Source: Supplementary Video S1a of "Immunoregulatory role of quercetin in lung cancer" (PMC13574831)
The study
The authors test what quercetin, a plant flavonoid, does to lung cancer cells in culture, in mice and in lung slices. One part uses a scratch (wound healing) assay to look at migration in two human lung cancer cell lines, A549 and H520.

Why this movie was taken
It is the control condition for A549 cells (human lung adenocarcinoma), without quercetin; the paper says DMSO at the matching concentration served as control. It is one of three repeats (a, b, c). Cells were seeded in a 24-well plate, grown for 24 h, treated with mitomycin C for 1 h, scratched in a line with a 100 µl pipette tip, washed, and put straight on the microscope. Phase contrast, no fluorescent marker, single panel. One image every 20 min for about 20 h. The cell-covered areas lie on either side of the cell-free scratch. No clock or scale bar is visible in the first and last frames.

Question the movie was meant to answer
How do the cell sheets and the cell-free gap behave over 20 h without quercetin?

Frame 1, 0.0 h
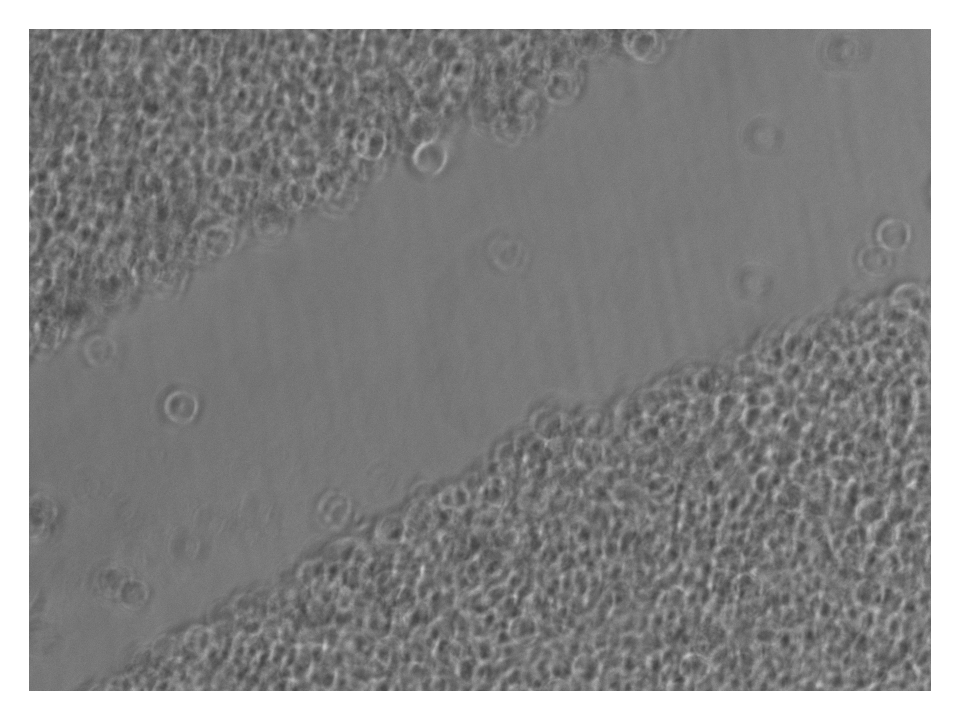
A549 cells, a human lung adenocarcinoma line with alveolar epithelial features, grow as a sheet, gripping the substrate through integrins and their neighbours through cadherin junctions. In other epithelial sheets, removing neighbours gives the border cells a free edge: contact restraint is lost, wound signals such as calcium and EGFR-ERK activity spread inward, and Rac-driven actin polymerisation pushes lamellipodia into the space while followers are pulled along. Mitomycin C crosslinks DNA and blocks most division, so any closure here should come mainly from migration and spreading. This control sets the untreated pace against which quercetin is judged.

At this moment the sheets have been cut but have not visibly responded. Both are densely packed with small, compact cells, and they end abruptly at a bare strip many cell diameters wide. The border cells show no clear flat protrusions, though thin lamellipodia would be hard to resolve at this contrast and focus. One margin is more ragged, with rounded cells along it, probably loosened by the tip. A few isolated round cells in or above the gap, several out of focus, are probably detached cells that survived the wash; whether they are alive or can reattach cannot be judged yet.

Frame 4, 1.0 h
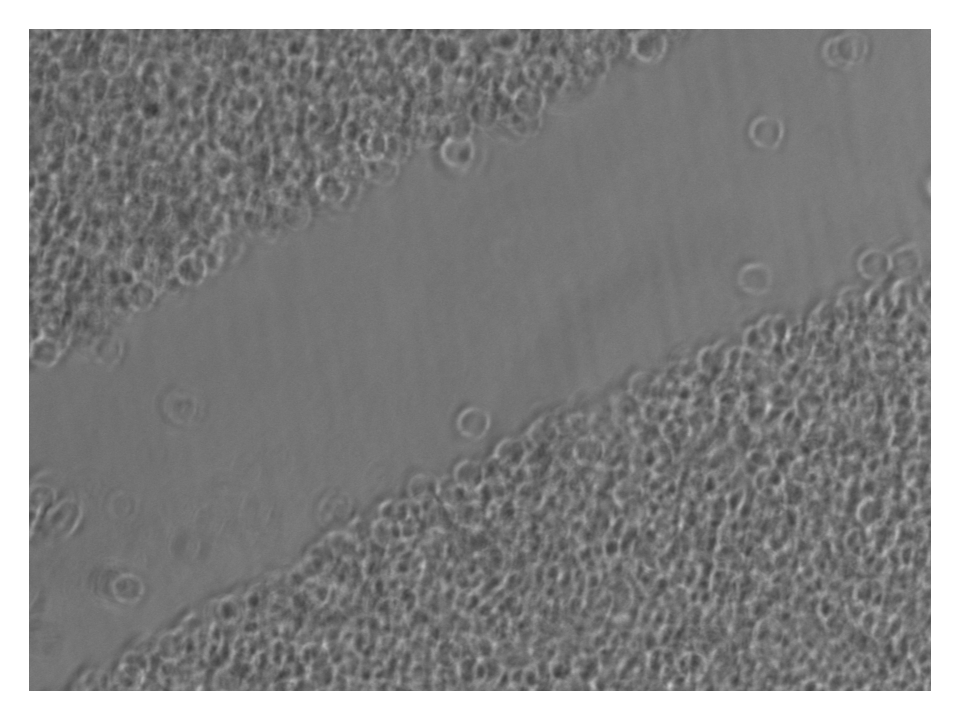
The sheets are already starting to close the gap, with little or no resting phase. By 1.0 h the front row on both sides creeps toward the gap by very roughly a sixth of a cell diameter, and the gap is about a twentieth narrower. Part of the earliest shift comes from refocusing, but outlines in the first row keep moving the same way from frame to frame and speed up over the hour, while cells four or more rows back hardly move. In other epithelia, border cells polarise, build adhesions and organise actin before they pull followers along; here that preparation is probably short or overlaps with the first movement, though phase contrast cannot show the signalling. The border cells now resolve as a row of rounded, bulging bodies, which may be focus rather than a shape change. No broad, flat protrusions are visible.

Some loose cells change too. One appears beside the smoother margin within the first 20 min and then stays put, while another drifts from just beyond that margin to almost touching it. Two in the open gap become sharper without moving sideways while a third blurs, so they probably lie at different heights and may be settling, though refocusing contributes. All of these remain round, so they have not visibly spread, and their viability is still unknown.

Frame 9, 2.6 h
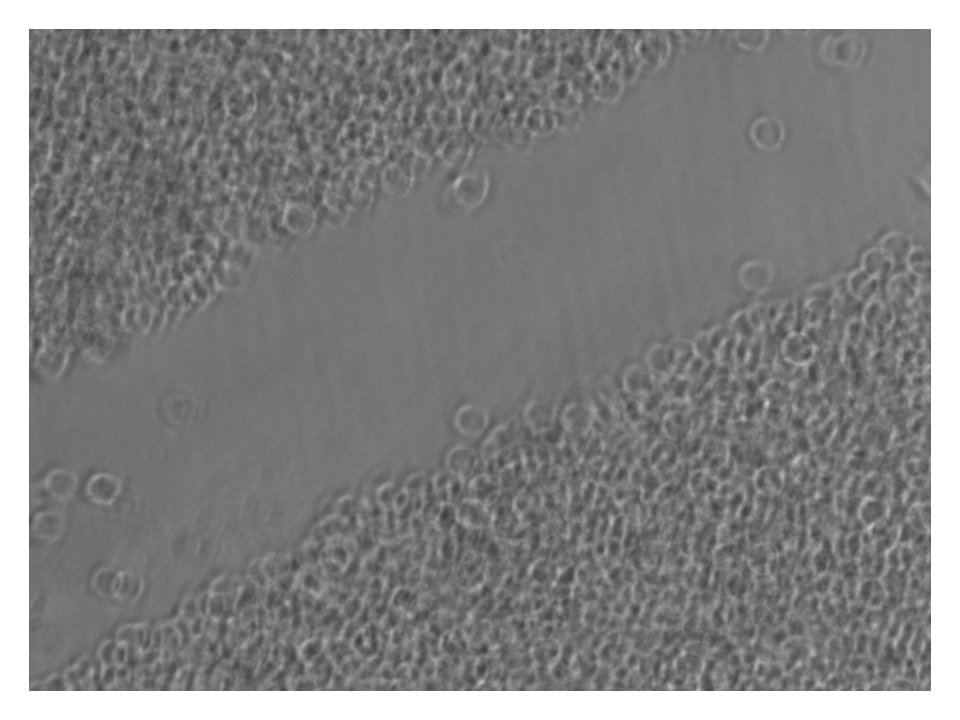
Closure is now well under way and at its fastest: since the scratch each sheet has advanced by a little under one cell diameter and the gap has narrowed by about a sixth. Isolated cells in the open gap hold their positions, so this is not stage drift. The movement that began in the first hour has picked up, as border cells probably gain traction through integrin adhesions and actin-driven protrusion. With mitomycin C present, migration and spreading are the likeliest drivers.

The advance is gradual and runs along nearly the whole of both margins, without long leader-cell fingers, and the ragged sheet is somewhat ahead over this interval. Border cells keep their neighbours, but the motion fades steeply inward: cells about two rows behind the front move at only about a third of its speed, and those four or more rows back hardly at all. The border is therefore drawing away from a nearly still interior, so its cells are probably spreading or decompressing rather than being carried by a moving sheet. Broad lamellipodia are still not resolved.

The sheets are also reaching loose cells: the smoother margin now touches or incorporates several, while one beside the ragged margin shifts forward ahead of it, probably pushed or carried. Isolated cells remain round, so those without sheet contact still show no visible spreading.

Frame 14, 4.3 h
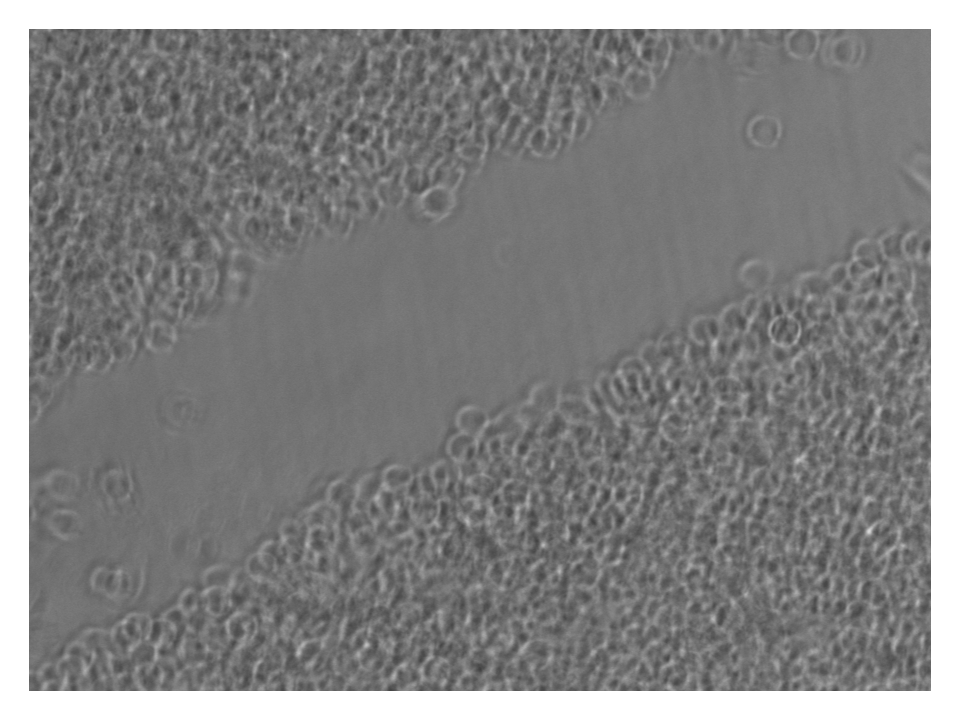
Both sheets keep closing the gap, now a little more slowly than over the previous interval but without a stall. Each margin advances by somewhat under half a cell diameter, bringing the total narrowing to about a quarter, while several isolated cells stay in place. Movement reaches behind the first row: a conspicuous round cell a few rows inside the smoother margin shifts toward the gap with its neighbours. Beyond about the fourth row the sheets are still almost motionless, so pulling by border cells or release of crowding in the outer rows fits better than pushing by the deep interior. Broad lamellipodia remain unresolved.

The smoother sheet has reached two waiting loose cells by moving up to them. The loose cell at the ragged margin behaves differently: it slides along the border by about one diameter, widens against the sheet for roughly an hour, then looks rounder again. Adhesion and tugging by border cells probably explain this, so it shows mechanical contact rather than stable spreading or viability. In the open gap, one loose cell drifts slightly and loses focus, suggesting weak attachment; none clearly spreads.

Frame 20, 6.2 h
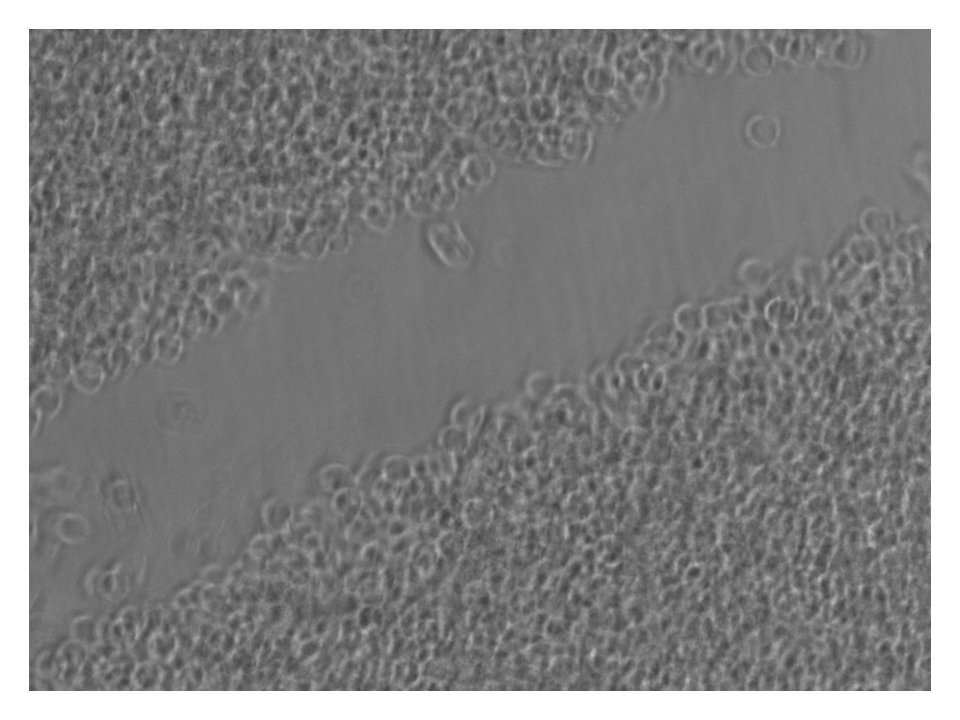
Both sheets keep migrating cohesively, each advancing by roughly half a cell diameter and narrowing the gap by about another tenth. Conspicuous cells near the smoother margin move with it, so the front still carries its neighbours. That border has become more uneven, with several rounded cells bulging up to one cell ahead. Local differences in traction could explain this, as could crowding that pushes cells outward; there are still no long fingers or resolved lamellipodia.

The loose cell at the ragged margin leads the change. It elongates into the gap, partly rounds, then elongates again as it moves more than one diameter ahead of the sheet. Repeated extension and forward movement make it probably alive and pulling on the substrate, so passive tugging, suggested earlier, now looks less sufficient. Its double outline might mean two overlapping cells; division is not shown. Most isolated cells stay round and nearly in place, without clear spreading.

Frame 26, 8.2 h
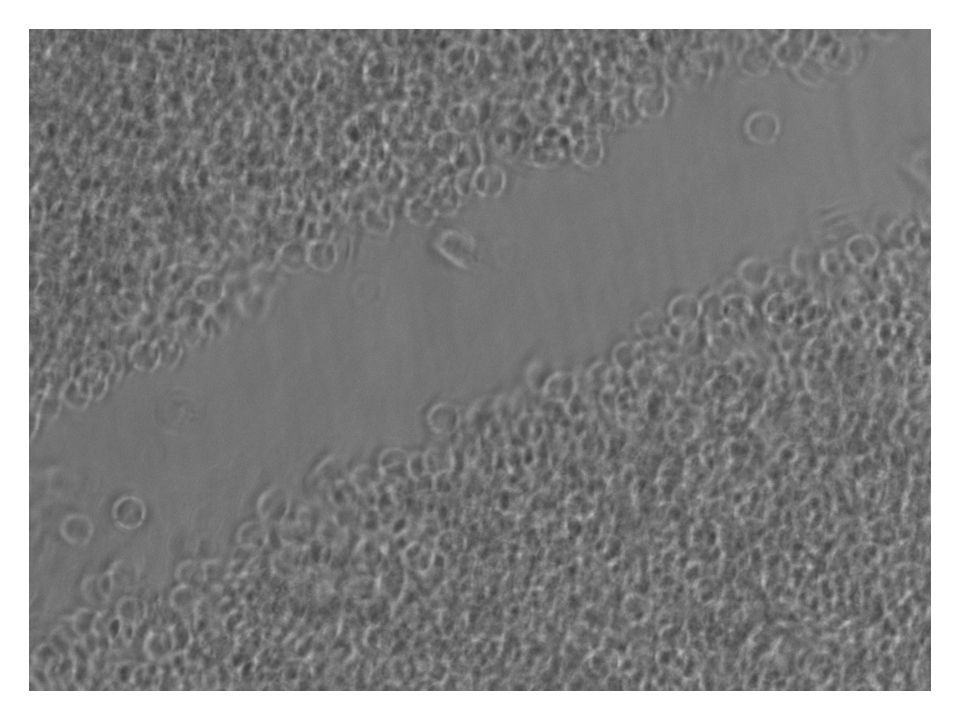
Both sheets are still closing the gap as cohesive fronts, but closure is now slowing clearly: each advances by roughly a third of a cell diameter, the pace is only about 60% of that in the previous interval, and most of the loss comes after about 7.5 h. The gap has now narrowed by about two fifths. There is no retreat, border cells still keep their neighbours, and they form no long fingers. A few rows behind the smoother margin, patches of the sheet become fainter and their outlines less crowded. Cells there may be flattening as the front makes room, although differences in height or focus could look similar. If crowding behind the edge has been relieved, less stored compression would be left to help the fronts outward, which could contribute to the slowing.

At that margin, one border cell shifts about one diameter along the edge by 7.2 h, then stays as a round bulge ahead of it, perhaps squeezed outward or weakly attached. The loose cell near the ragged margin keeps rounding and re-elongating but gains little ground, so it is active without the sustained forward migration its earlier advance suggested. Near the smoother margin, another loose cell turns sharply round between 7.5 and 7.9 h while its neighbour barely changes, which fits settling or rounding; it has not visibly spread.

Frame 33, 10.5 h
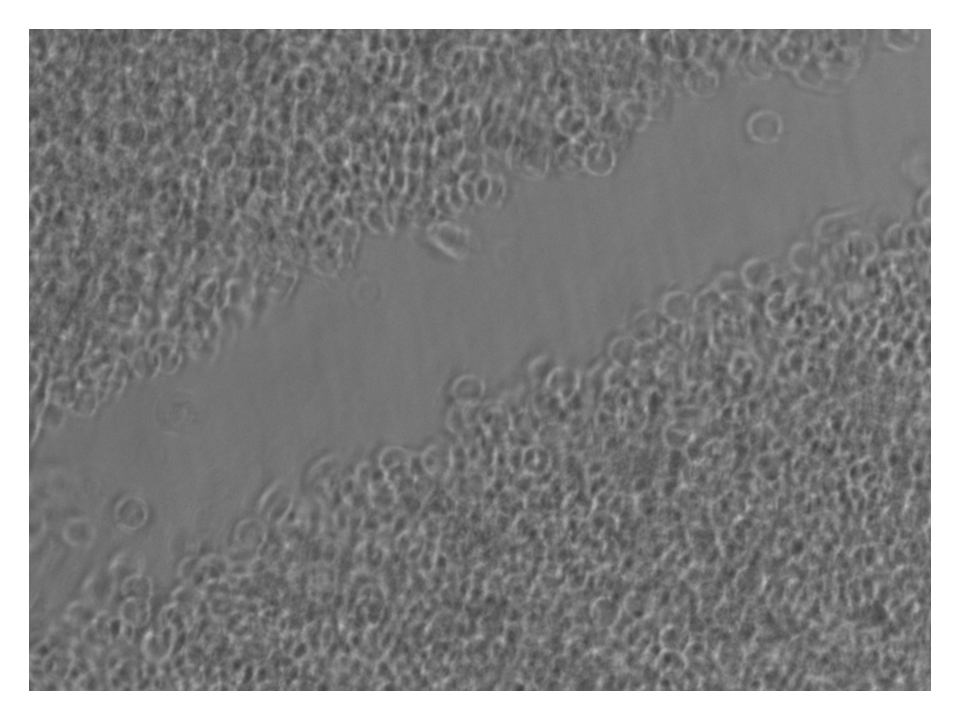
Closure has dropped to a slow creep. Over these 2.3 h the two sheets together gain only about a fifth to a third of a cell diameter, so the gap narrows by roughly a twentieth of its remaining width, at about a third of the previous interval's pace. The ragged sheet supplies most of it, gaining up to about a third of a diameter along its more active stretches, while the smoother sheet barely advances in many places. Isolated cells hold position, so this is not drift. Both fronts lose speed within an hour or two of each other although wide free space remains, so something probably changed throughout the culture, such as fading wound signals, relief of crowding or weaker traction. Behind the ragged border, several cells look narrow and lengthened toward the gap, which fits stretching along the direction of travel, though compression or overlap could look similar. Deep in the smoother sheet, outlines keep changing without clear net flow, suggesting local jostling.

The ragged sheet has now reached its loose cell. That cell remains elongated while it eases back toward the sheet by about a third of a diameter, probably through renewed contact.

The bulging cell on the smoother margin loses its round outline near 8.9 h, creeps about one diameter obliquely along the edge and into the gap, then rounds again. Such gradual movement suggests it is probably alive and migrating, rather than merely squeezed out, as suggested earlier.

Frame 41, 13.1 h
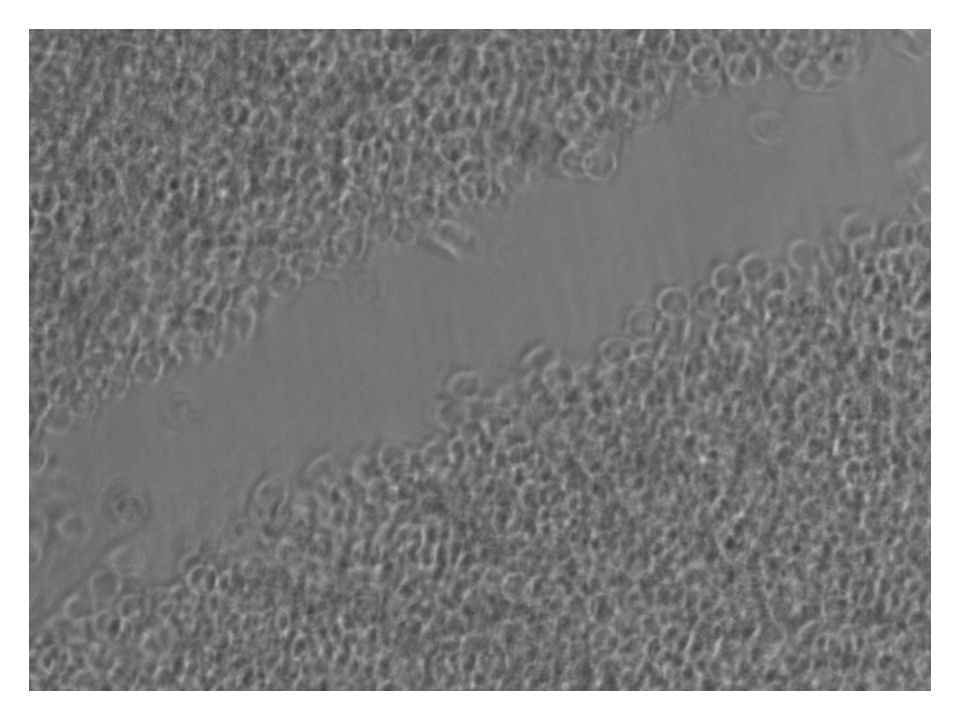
The sheets keep closing the gap at the slow pace reached earlier: it narrows by only about a twentieth of its remaining width. The two sheets now contribute about equally, each front gaining roughly a seventh of a cell diameter on average, so the earlier lead of the ragged sheet does not persist. The ragged margin still has local spurts of up to about half a diameter, and the smoother margin has some too. A fading wound stimulus, relief of crowding or weak border traction could each explain the slow pace; the movie cannot separate them.

Some narrow cells behind the ragged border look rounder, while a similar aligned group appears inside the smoother sheet. Such shapes are therefore local and reversible, which weakens my earlier link to stretching along the advance. Deep in that sheet, outlines change without clear net flow, and one small, very bright spot persists from 12.8 h, possibly a rounding or dying cell.

The creeping cell on the smoother margin has paused, and the ragged margin's loose cell stays in contact. Two isolated cells blur about an hour apart without moving sideways, so whole-field refocusing alone is unlikely; slight lifting or shape change is possible, but not clear spreading.

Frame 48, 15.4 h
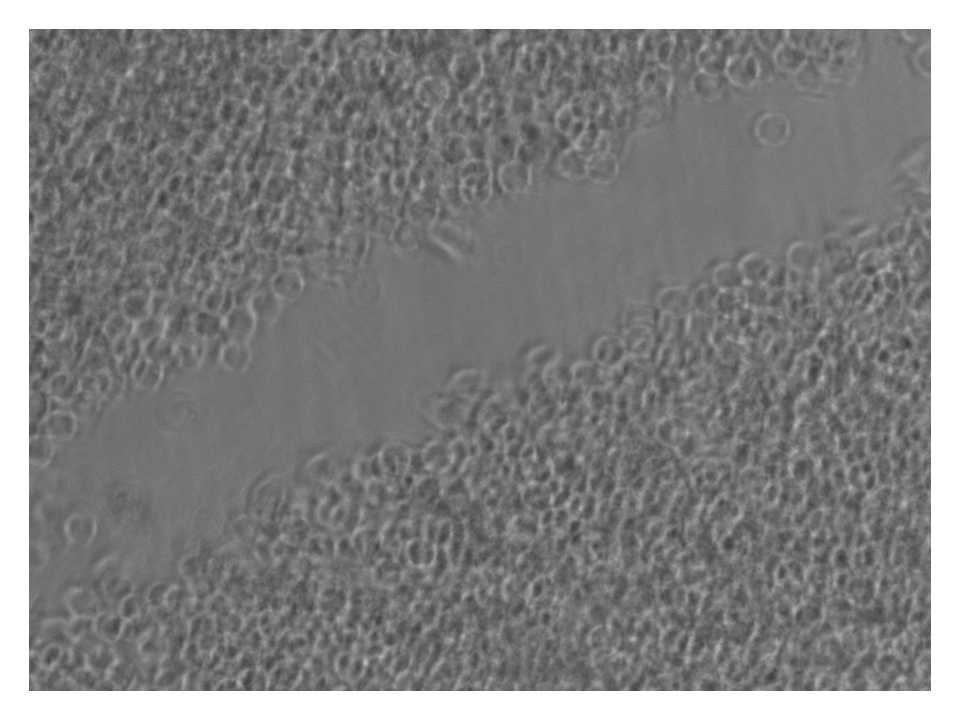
Closure is nearly stalled and partly local: the gap narrows by only a few per cent, and most of the smoother margin holds its place. The ragged sheet makes its clearest gains along a couple of short stretches; in one, a rounded border cell moves about half a diameter into the gap and its neighbours follow less far. Its border cells therefore still have room and can advance, so the slowdown probably reflects weaker or less coordinated traction, although less pressure from behind would look similar. Behind the ragged edge the outer four or five rows creep toward the gap at much the same very low speed as the front, unlike the early hours when the front outran its followers, so the border is no longer pulling away from the cells behind it.

The creeping cell on the smoother margin stays near its place but, with the cell touching it, changes from a round to a lower, more angular outline, which fits partial spreading. The ragged margin's loose cell remains in contact.

Deep in the smoother sheet, outlines keep changing without net flow, though single cells cannot be followed there. The bright spot is lost by about 13.4 h, so it gives no firm evidence of death. Of the isolated cells, one regains a sharp outline while another blurs, which suggests differing heights or focus; neither clearly spreads.

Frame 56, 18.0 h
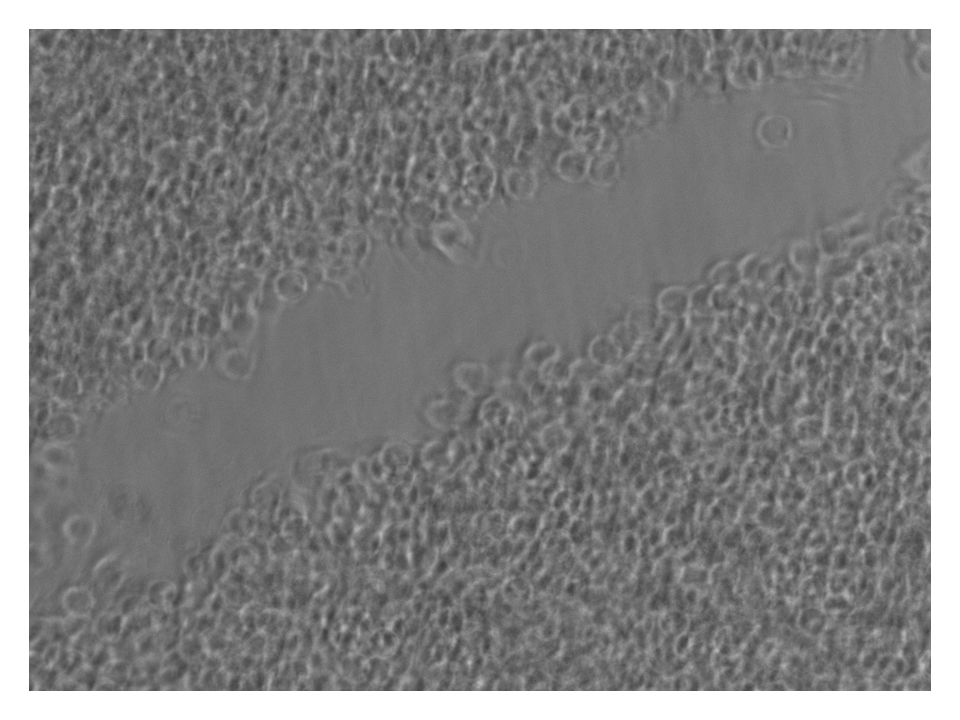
The sheets stay close to a standstill as fronts: over this interval the gap narrows by no more than a few per cent, and part of the small shift of some ragged-margin cells is matched by the isolated cell in the gap, so it is drift. The rounded border cell that advanced earlier holds its ground without drawing its neighbours further, so that local advance was not sustained. Once drift is allowed for, the outer few rows on both sides still creep toward the gap together, by well under a tenth of a cell diameter per hour. This weak directed movement is shared by neighbours rather than led by a fast front.

Single cells at the edge stay active without gaining ground. On the smoother margin, the creeping cell and its partner stay angular until about 17 h, then separate into two distinct, rounder bodies at the edge. The partial spreading I inferred was therefore reversible. The ragged margin's loose cell also shortens between 17 and 18 h while keeping contact. Such rounding suggests contraction or weakened adhesion, though changing height could contribute.

Deep in the smoother sheet, cell outlines still change without net flow toward the gap, but more slowly than in the first hours, so the interior appears to be quieting as well. Probably weak or unstable traction at the edge limits progress; mitomycin C toxicity could also contribute.

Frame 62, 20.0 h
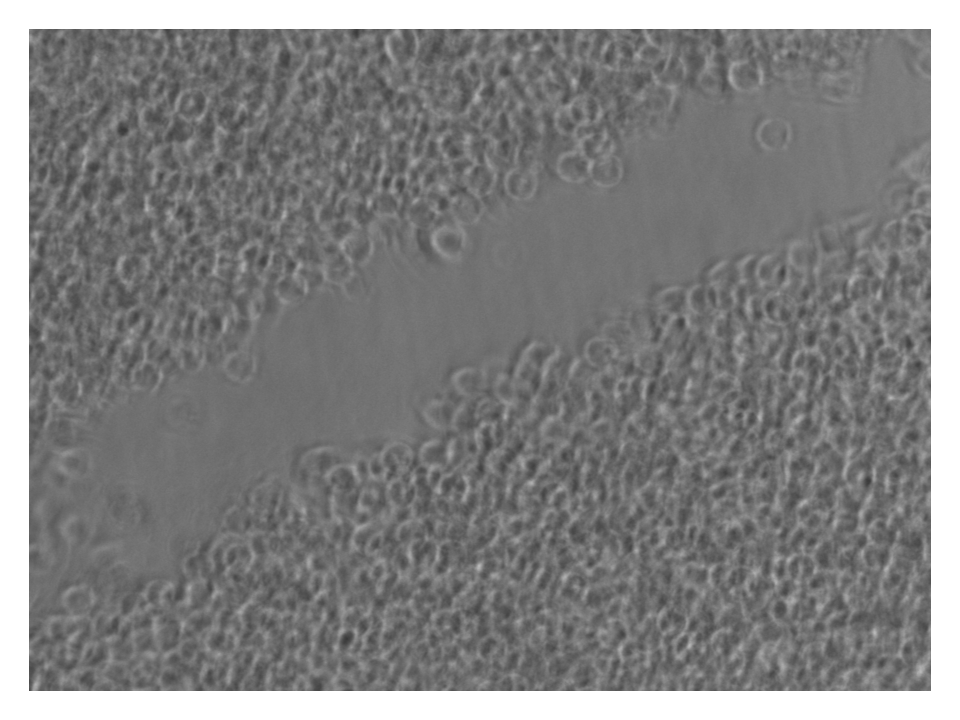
The sheets end the recording at a standstill as fronts, with the gap still open by about five cell diameters. Most border cells shift no more than the isolated cell in the gap, so net closure over these two hours is at most a couple of per cent. Compared with the start, about half the original width has closed, and roughly four fifths of that was achieved by 8.2 h. For this untreated repeat, that means early cohesive migration, a sharp slowdown at about 7 to 9 h and then a long creep, not complete closure.

Single cells still change shape. The ragged margin's loose cell rounds up sharply by 18.4 h, draws out a blunt point again by 19.0 h, and then stays mostly compact beside the sheet. Rounding that partly reverses within an hour fits contraction with some adhesion kept and argues against simple detachment, though death cannot be excluded. On the smoother margin, the creeping cell and its partner barely move, but neighbours bulge into the notch beside them, a local filling without a wider advance. Deeper outlines keep changing without net flow, so some motility outlasts directed closure. Fading wound signals, weak traction, reduced crowding or mitomycin C toxicity remain possible causes.

